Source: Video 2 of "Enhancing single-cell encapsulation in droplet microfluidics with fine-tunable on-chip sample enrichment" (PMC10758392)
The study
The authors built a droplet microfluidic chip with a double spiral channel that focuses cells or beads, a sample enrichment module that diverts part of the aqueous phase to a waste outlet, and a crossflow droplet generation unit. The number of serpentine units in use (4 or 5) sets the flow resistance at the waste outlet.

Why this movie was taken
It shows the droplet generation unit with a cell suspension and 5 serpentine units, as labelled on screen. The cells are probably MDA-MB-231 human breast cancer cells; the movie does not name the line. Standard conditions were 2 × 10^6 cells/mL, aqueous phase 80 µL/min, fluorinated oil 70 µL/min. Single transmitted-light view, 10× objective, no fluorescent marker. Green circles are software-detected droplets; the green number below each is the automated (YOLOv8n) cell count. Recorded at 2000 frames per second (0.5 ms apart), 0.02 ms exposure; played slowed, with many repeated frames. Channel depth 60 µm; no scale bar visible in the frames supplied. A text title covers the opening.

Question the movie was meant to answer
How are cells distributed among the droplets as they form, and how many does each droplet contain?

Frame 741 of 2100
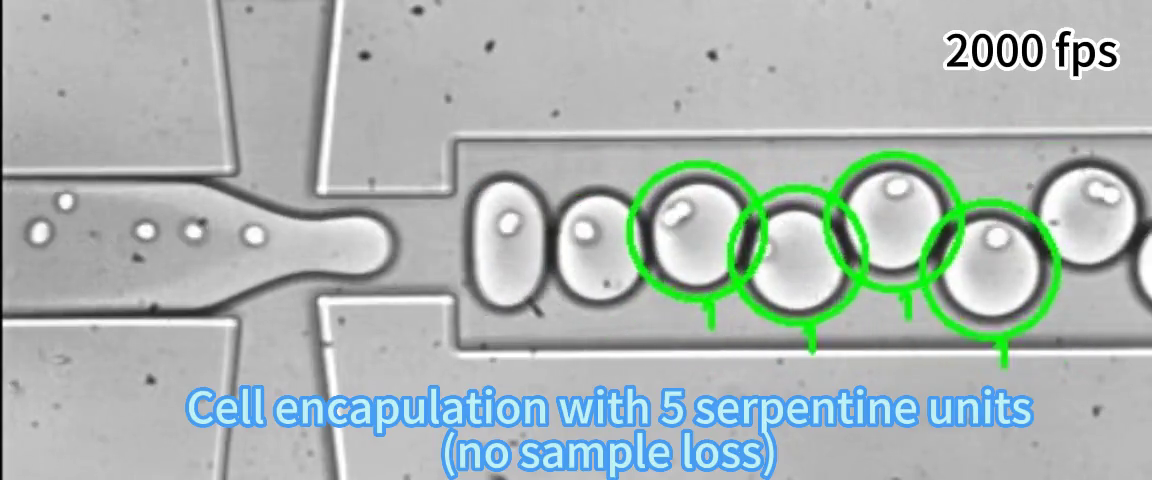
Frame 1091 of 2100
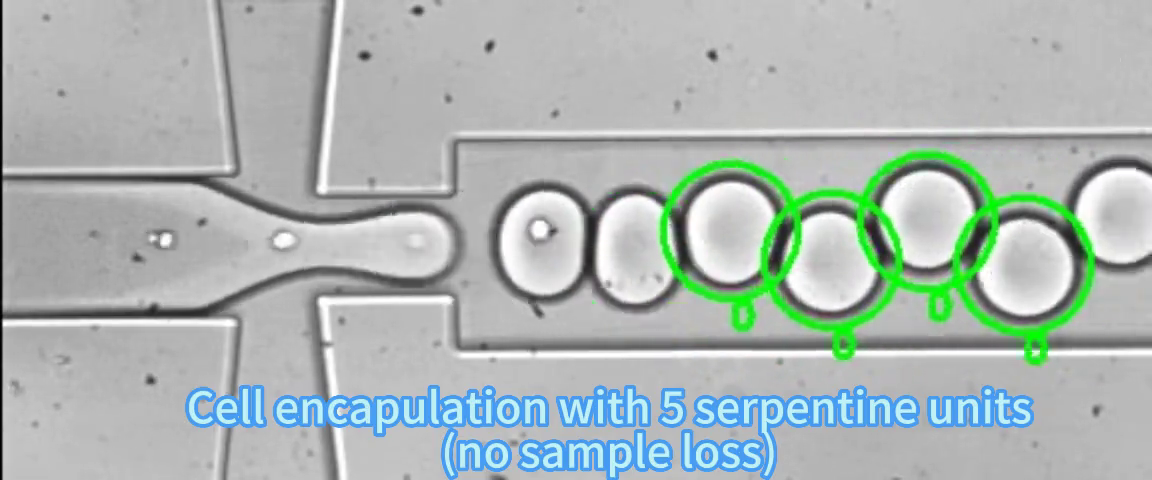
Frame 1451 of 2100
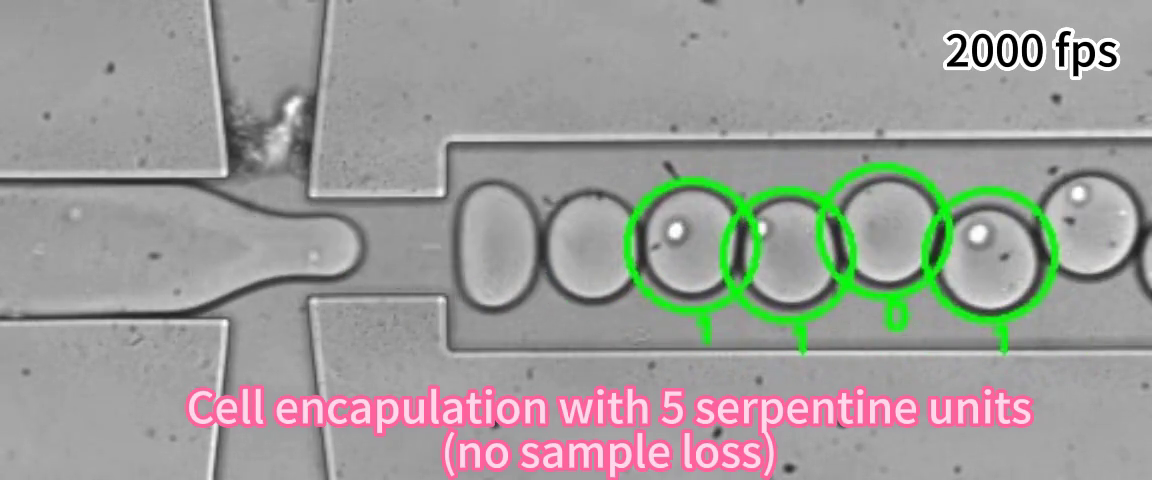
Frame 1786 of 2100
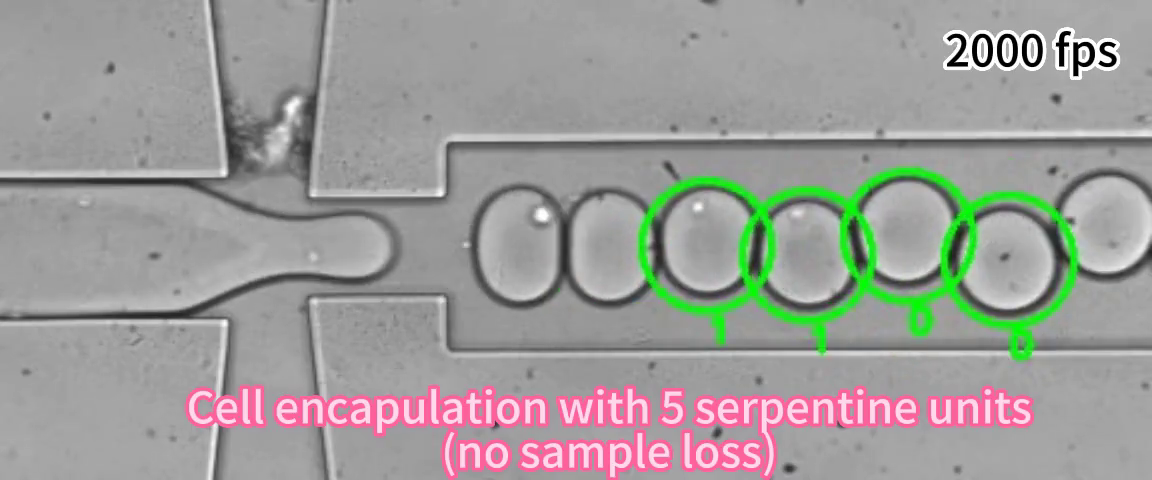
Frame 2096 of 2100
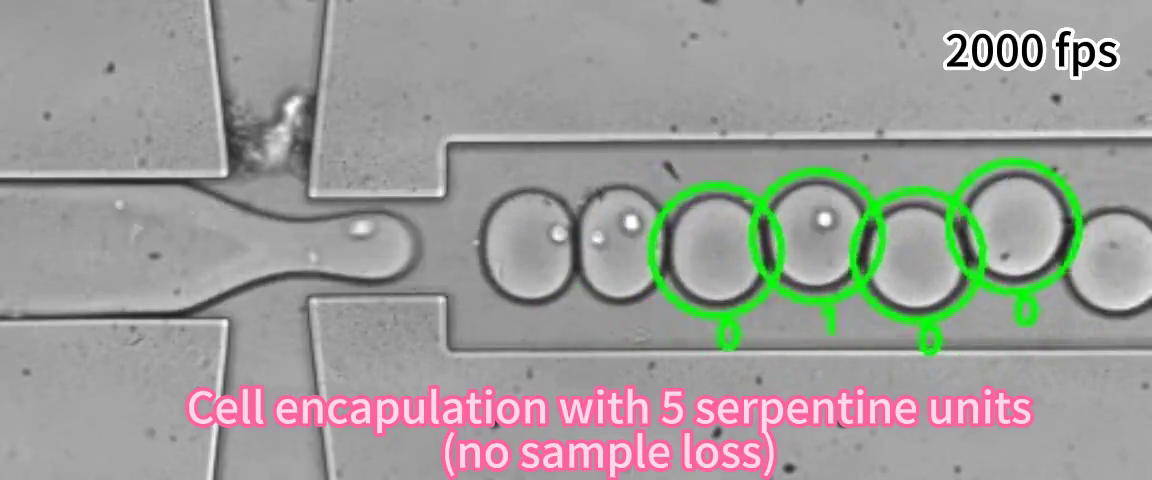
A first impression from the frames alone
Four units seem to strip cells preferentially, the reverse of enrichment. Seen: mean occupancy falls from 0.94 to 0.38, while droplets look similar in size and form almost as often (about 1.6 versus 1.7 per image). Cells also travel more than twice as far off the midline, still in a narrow path. Established: diverting a well-mixed suspension lowers flow but not concentration. Inference: if the inputs match, the waste branch must take the cell-rich part of the stream. A dividing streamline moved into the cell band would do this, and survivors would lie nearer the channel wall formed by that streamline, which fits the larger offset. Beads in the companion movie gained occupancy at four units, so the cell band may be broader than, or displaced from, the bead band. Different cell input, settling or focal plane remain possible.

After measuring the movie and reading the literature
Removing more liquid also removes most cells
When the chip was set to throw away slightly more liquid before making droplets, far fewer cancer cells reached the droplets (about 36 in 109 droplets instead of 125 in 132), and the authors already report that the missing cells go to waste.

The chip lines cells up in a spiral, discards part of the liquid at a fork, and packs the rest into droplets. Discarding more liquid should concentrate the cells. The first reader noticed that with four waste units, in place of five, the droplets held fewer.

The test that would settle the cause, counting cells in waste and input, cannot be run: the movie shows neither, and there is one cell recording per setting. What can be seen is clear. At five units about 125 cells arrive for 132 droplets; at four, about 36 for 109, while droplets form almost as often and at almost the same size. The cells also travel nearer one wall: 33 of 34 lie far off the midline at four units, against 19 of 124 at five. Beads in the companion movie do neither: 155 for 107 droplets at four units, 115 for 134 at five, with little change of position.

The explanation is the authors' own. The title card says 'with sample loss'; the running caption that says otherwise is a slip, since Figure 7a shows the same view, with the same debris, labelled four units. The text says cells are lost and collide at the junction. Figure 6a(iii) shows the cell line splitting at the wedge at four units, and Figure 6b(iii) shows it whole at five. My counts, 0.95 and 0.33 per droplet, match the paper's tables, 0.90 and 0.31, and the latter lies below the paper's unenriched value of 0.407. Moving a dividing streamline through outlet resistance is known elsewhere (PMC7142704).

Several measurements limit this. Removed liquid differs by only four points, less than the shift in cell position would simply require. Bead and five-unit cell fluxes exceed the nominal supply, so inputs were not equal or exact. The smaller droplets reported at four units are not seen. That the wall is the wedge side is inferred from straight chip geometry.

One detail is not in the paper: large objects are 55 of 124 at five units and 5 of 34 at four. It survives blurring, but size drifts within the five-unit clip and the late part overlaps the four-unit clip, so a selective loss of large cells is only a lead. The main finding is real, correctly read, and already published in the source paper, so I score it low.

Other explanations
1. More dilute, settled or clumped input in the second recording. For: bead flux differs by 40% between the two bead recordings, and reaches 4210/s against a nominal 2670/s, so inputs vary. Against: it does not explain the offset in 33 of 34 cells or the split line in Fig. 6a(iii); Fig. 7a labels the input 2x10^6/mL. Not testable without a count of the inputs. Main cause 0.07; contributor about 0.4.
2. Cell jam at the wedge. For: cells pile at the tip in Fig. 6a(iii), and the paper says cells 'collide at the junction'. Against: no jam is visible here because the fork is out of view. The debris in the upper oil inlet is downstream of the fork. Contributor about 0.4; it acts with, not instead of, diversion.
3. Detection or focus artefact. Against: empty channel and droplets are plain by eye; my counts (0.95, 0.33) match the paper's tables (0.90, 0.31). Probability 0.01.
4. A batch of smaller cells focusing elsewhere. For: cells kept at four units are smaller. Against: does not by itself split the line. Main cause 0.02; contributor about 0.1.

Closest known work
PMC10758392 (opened, source paper): same loss, same cause and same counts; left over are only the measured offset and the cell-size difference. Nearest other paper: PMC7142704 (opened, passages): outlet resistance ratio moves the streamlines separating side outlets from the main channel and changes the size cutoff; differs in being a co-flow sorter without droplets. PMC8578950 (opened, passages): double spiral with a bifurcation whose flow balance sends cells of different size to collection or waste; aimed at tumour-cell sorting. PMC8383763 (not opened, abstract only): Dean ordering for droplet co-encapsulation.

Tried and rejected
Counting file frames as independent (each image repeats). YOLO labels as counts. Droplet spacing mode of 96 px, quantised by the circle search, replaced by 96.8, 98.9, 97.9 and 106.1 px. FWHM size of saturated cells, replaced by zero-crossing diameter with a blur control. My first statement that small cells 'hardly fall' compared images per frame; counting distinct cells gives a fall of about 54%, so it is withdrawn. My first report's 'fourfold closer approach' was an error; the offset grows 2.4-fold. Measurements against the reading: bead and five-unit cell fluxes above nominal supply; offset shift larger than 4 points of extra removal gives simply; droplets not smaller at four units as Fig. 3d has it, 52.8 vs 52.2 px for cells and 56.2 vs 54.0 px for beads; size drift inside the five-unit clip.

